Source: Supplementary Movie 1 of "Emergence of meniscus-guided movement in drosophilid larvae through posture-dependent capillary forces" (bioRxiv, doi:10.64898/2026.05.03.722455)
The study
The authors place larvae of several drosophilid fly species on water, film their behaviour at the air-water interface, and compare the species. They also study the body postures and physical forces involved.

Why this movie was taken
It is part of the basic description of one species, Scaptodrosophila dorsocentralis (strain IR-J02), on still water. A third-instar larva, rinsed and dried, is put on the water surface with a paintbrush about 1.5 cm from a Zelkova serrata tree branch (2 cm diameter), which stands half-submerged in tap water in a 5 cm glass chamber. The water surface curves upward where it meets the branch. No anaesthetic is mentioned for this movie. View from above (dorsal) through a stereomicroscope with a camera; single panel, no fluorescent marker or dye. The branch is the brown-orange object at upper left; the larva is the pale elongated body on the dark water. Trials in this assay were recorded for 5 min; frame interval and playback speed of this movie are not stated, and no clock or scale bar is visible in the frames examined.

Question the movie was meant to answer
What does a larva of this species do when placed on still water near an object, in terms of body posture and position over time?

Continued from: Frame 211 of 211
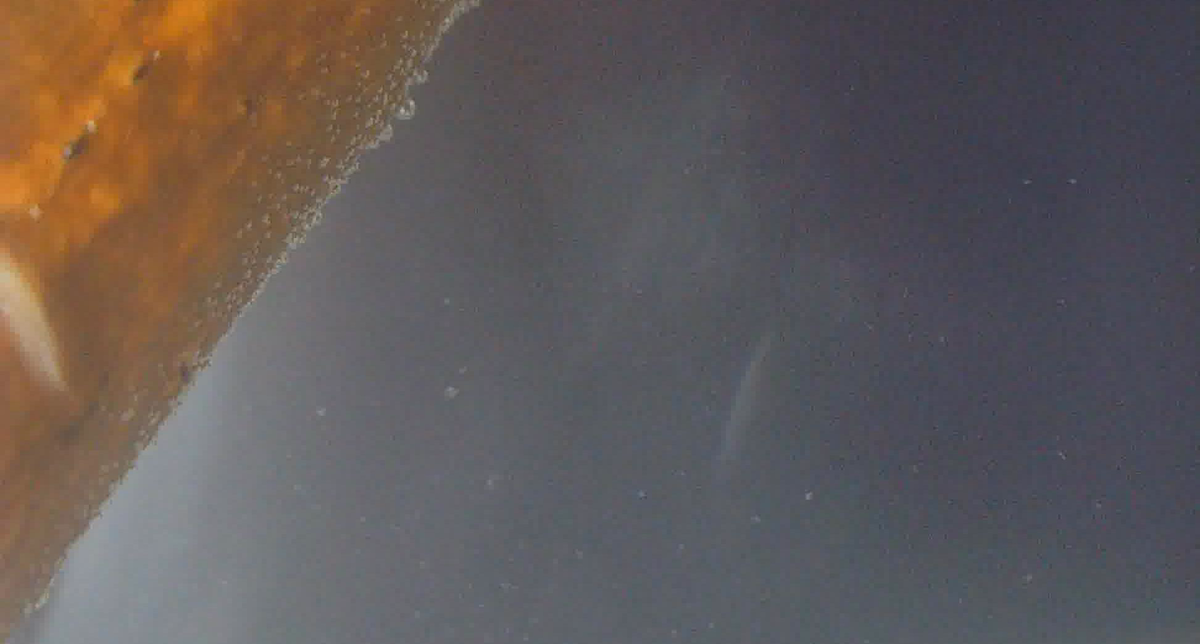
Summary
A fly larva lacks grip on water, but it can float by surface tension and shape its body with segmental muscles. Early on (frames 1–16) the larva folds into a C, turning its head toward the branch, and then stretches its slender tail across the inner side. It slips slightly away and stalls (to about frame 43), gaining no ground. From about frame 43 to 98 it keeps that C and glides to the bark head first, without visible strokes. Its speed rises about eightfold between frames 57–65 and 96–98, and keeps rising until the head meets the bark. Distant specks hardly move, those ahead step aside, and the one just behind follows for about four-fifths of the distance at first but only a quarter near the end, so a carrying current is unlikely. Capillary attraction up the branch's meniscus is the best explanation, with muscles needed only to hold the posture. The bark then stops the larva, and its rear rocks while the head stays put (98–125). It uncurls (about 140–179) and crawls out head first (179–211), its tail leaving the water last.

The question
Placed on still water, this larva neither sinks nor swims. It bends, holds a C, moves to the branch at increasing speed in that posture, and leaves the water by crawling. The movie answers the descriptive question clearly for this one animal: frames 1–43 show the curling, 57–98 the glide, 98–125 the arrest at the bark, and 152–211 the uncurling and exit. It answers the mechanism only partly, because the top view hides the meniscus and any vertical bending, and frame intervals are unknown. Other recordings from the same study help. A side view of this species shows the head tip raised to the surface, the midbody hanging below, and the tail stalk reaching up to the surface, so the C seen here is probably the top view of such a posture. A *D. melanogaster* larva filmed near a branch keeps bending and straightening and does not approach it. Neither proves that the posture causes the attraction, or that the larva aims for the branch.

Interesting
1. A bright bead sits at the tail tip (late in 16–43 to about 98) and thins as the larva nears the bark. It may be air held at the posterior spiracles or a dimple where the tail is fixed to the surface, which would aid breathing and help shape the interface. That it sits at the tail is fairly sure; what it is, only low to moderate. High-magnification side views, and gently wetting the spiracles, would test this.

2. Pale lobes at the head tip close and reopen around the dark mouthparts (43–92) while the glide continues. They could be head movements or a changing water line where the head meets the surface. Floating bodies are drawn to a wall when both tilt the surface the same way [PMC8004620], so how the head lifts the water matters. The change itself is fairly sure, its meaning is not. Side-view close-ups with surface imaging would decide.

3. The C outlasts arrival, opening only well after contact (about 140–179), and the rear rocks several times first. Touch may trigger a switch from holding to crawling, or the timing may be coincidental. Confidence is low from one animal. Touching floating larvae with wet and dry probes, or silencing mechanosensory neurons where genetics allow, would test it.

